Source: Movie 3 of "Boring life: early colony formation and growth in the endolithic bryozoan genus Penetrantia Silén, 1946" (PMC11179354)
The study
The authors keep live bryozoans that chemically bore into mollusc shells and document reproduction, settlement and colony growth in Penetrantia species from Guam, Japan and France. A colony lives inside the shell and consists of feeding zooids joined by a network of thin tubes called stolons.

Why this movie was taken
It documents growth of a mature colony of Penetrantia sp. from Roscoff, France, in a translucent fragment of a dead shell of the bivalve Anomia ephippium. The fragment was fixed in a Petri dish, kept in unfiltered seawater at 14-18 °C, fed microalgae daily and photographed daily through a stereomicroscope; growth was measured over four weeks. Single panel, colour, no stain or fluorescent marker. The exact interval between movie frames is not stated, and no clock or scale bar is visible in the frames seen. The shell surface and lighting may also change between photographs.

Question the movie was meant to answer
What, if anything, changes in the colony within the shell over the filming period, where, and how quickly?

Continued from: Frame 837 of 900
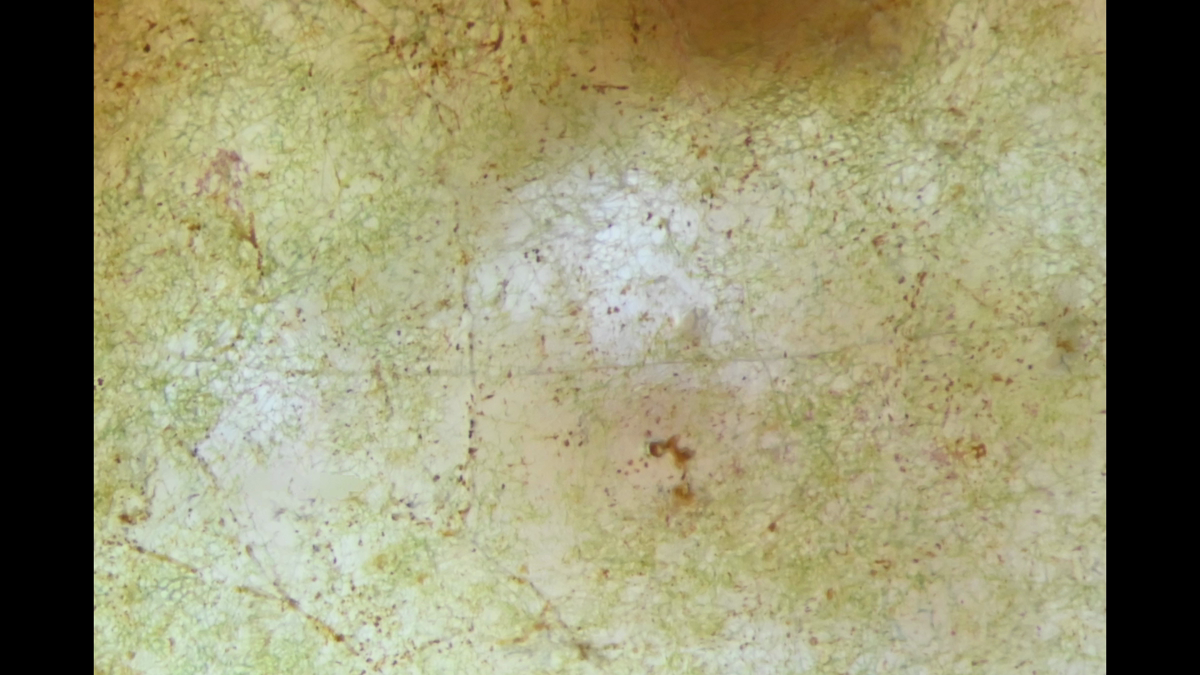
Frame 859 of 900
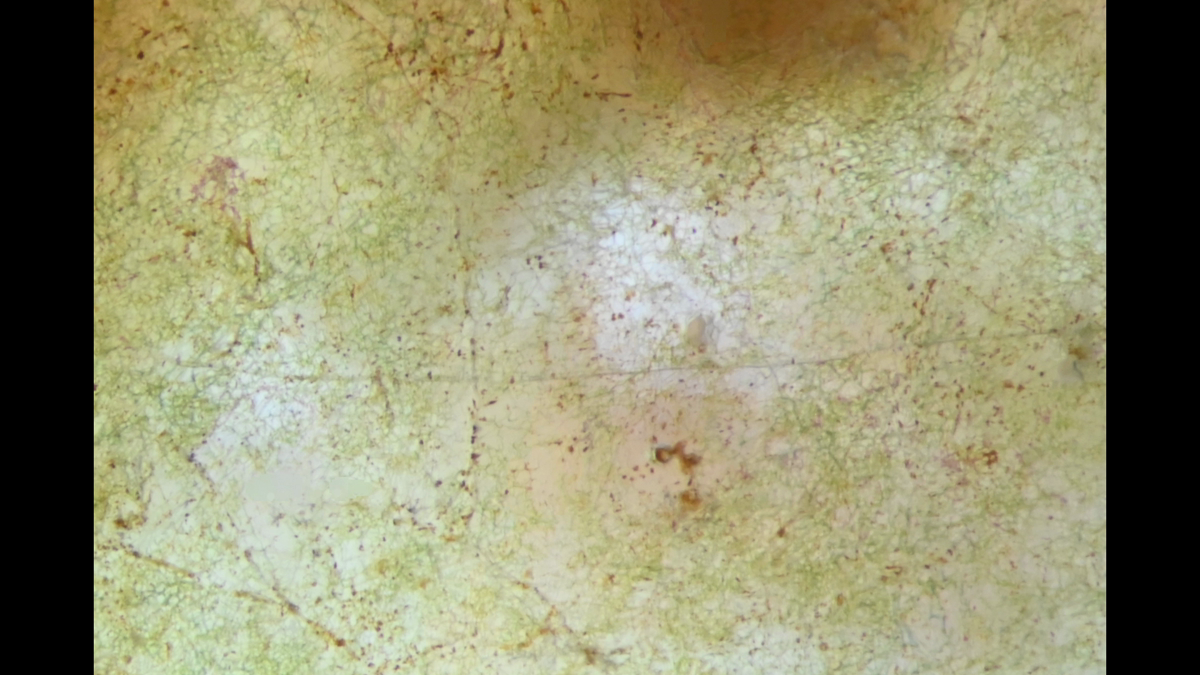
The zooid-like body near the pale patch probably now shows an opening. In the one new photograph, its pale patch has become a compact oval with a crisp curved rim, in the same place as before. An opening closed by a lid is plausible, since *Penetrantia* zooids carry an operculum (PMC11024686), but its abrupt arrival and smooth surface leave retouching possible, and no lophophore shows. The triangular swelling between it and the stolon is now overgrown by green filaments.

The stolon's tip shows no resolvable boring. The short grey streak at the end of the distal trace lies very slightly farther past the irregular line, but fixed specks have spread apart too, so a small magnification or tilt change can account for it. The tip may be slowed or paused, though a very thin, deep or hidden extension could still be missed.

The older stolon looks sharper below the pale patch and fainter toward the crossing, on an unchanged course, which fits a focus difference along its length. The body farther back turns paler in the same step. A fine filament crossing the stolon was already there, so it is not a new branch.

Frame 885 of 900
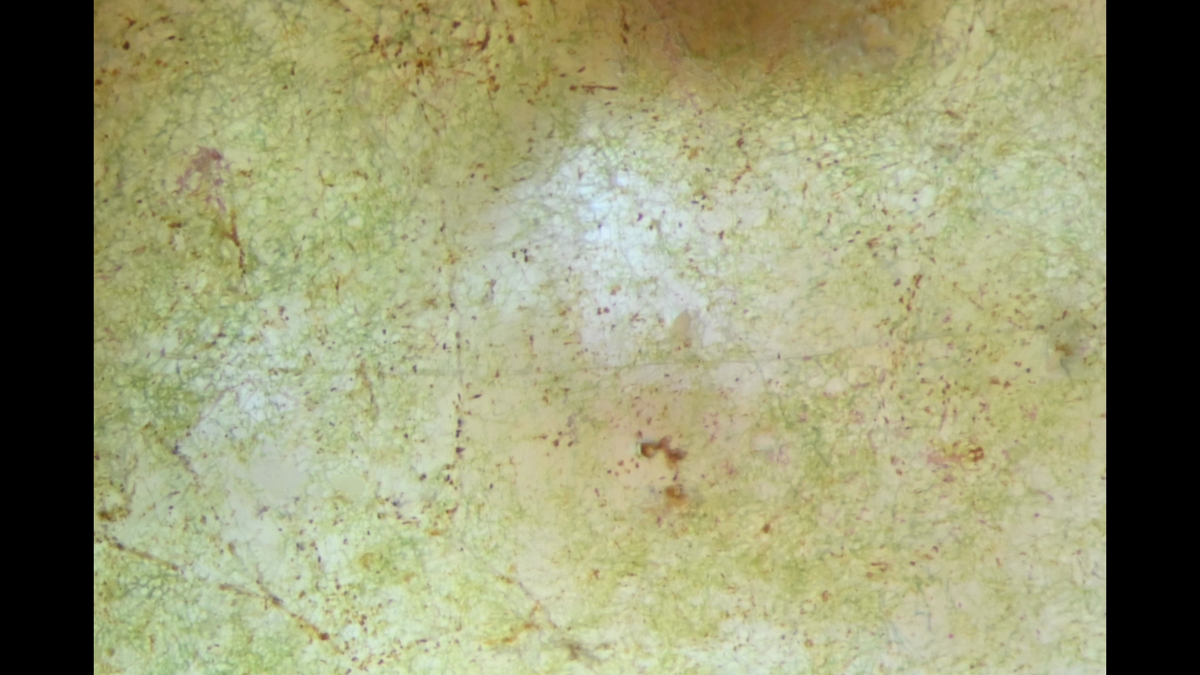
The stolon's tip shows no resolvable boring: the colony looks unchanged until a single new photograph late in the interval. Allowing for the fragment's shift, the short streak on the distal trace lies about as far beyond the irregular line as before, with shell still ahead. The visible end has now stayed put for about fourteen photographs. A slowed or paused tip is possible, but the trace is fainter now and runs into dense filaments, so an extension could be hidden.

Behind the tip, the older stolon pales along most of its length on an unchanged course, again more like focus or lighting than tissue loss. The zooid-like body near the pale patch keeps its smooth pale oval at the same place and about the same size, while the dark area around it shrinks. An oval that persists through three photographs is more consistent with a zooid's opening than a focus effect would be, though retouching remains possible. The body farther back keeps its place, and neither shows a lophophore. No new branch is convincing. The surrounding filaments look greener where the lighting changed, so further algal growth within this interval is unproven.

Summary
A *Penetrantia* colony explores shell by lengthening stolons at their tips, where cells probably divide and dissolve calcium carbonate, and adds stalked zooids along the sides of the stolon behind (PMC11024686). This movie shows the first and probably the second. One stolon tip advances steadily, about a quarter of the starting gap per photograph: it closes the gap to the irregular line in about four photographs (frames 1-108), crosses without turning, and lies about two and a half to three gaps beyond by frame 345. It then reaches the edge of the view. When shifts of the fragment reveal the outer shell (frames 473-517), the thread runs to about four gaps beyond, as expected had the pace continued. From frame 517 its visible end stays put. Meanwhile a triangular swelling forms on the stolon about three gaps behind the tip (from about frame 45), a body grows beyond it (frames 151-431), and a smooth pale oval appears in that body at the end (frames 837-885). Another body develops beside a second thread near the edge (frames 45-195). No branch or lophophore was convincing, so feeding went unseen. Around the colony, the filament mesh became denser.

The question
The movie answers most of it. The colony changes at the stolon tip and, behind it, at probable zooid buds; older stolon keeps its course, and its changes in contrast reverse, so they were probably optical. Tip growth was steady for at least the first sixteen photographs and probably until about frame 517. There are 41 distinct photographs, about 22 frames each. One per day would make about six weeks, longer than the four weeks of measurement, so I give pace per photograph; without a scale bar there is no absolute rate. Whether the tip then stopped is open: no thread could be detected beyond its visible end, but a faint one would be lost among the dense filaments.

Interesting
1. The young body's dark area grew several-fold over about thirteen photographs and then levelled off, while neighbouring shell changed little. In the boring bryozoan *Immergentia*, a bud becomes a zooid in about 8-15 days (PMC11686985), and the paper's other growth movie shows openings forming on side bodies of a *Penetrantia clionoides* stolon. My confidence in a zooid is fairly high; that the late pale oval is its opening is less certain, because retouched patches occur elsewhere. Micro-CT of the fragment, or filming for lophophores, would test this.

2. The visible tip stopped where the filament mesh is dense. The filaments could compete for space or alter carbonate chemistry, the colony could redirect resources to zooids, or the mesh could merely hide the tip. The mesh's increase is likely; any causal link is a guess. Fragments kept dark or at different food levels, imaged in depth, would separate these.

3. Pink-purple filaments beside the pale patch multiply from about frame 195, peak around frames 345-450 and have largely faded by 645, while another tuft persists. Shell-boring red algae, such as a conchocelis stage, are possible. Turnover is fairly certain, identity is not. Phycoerythrin fluorescence and sequencing would tell.

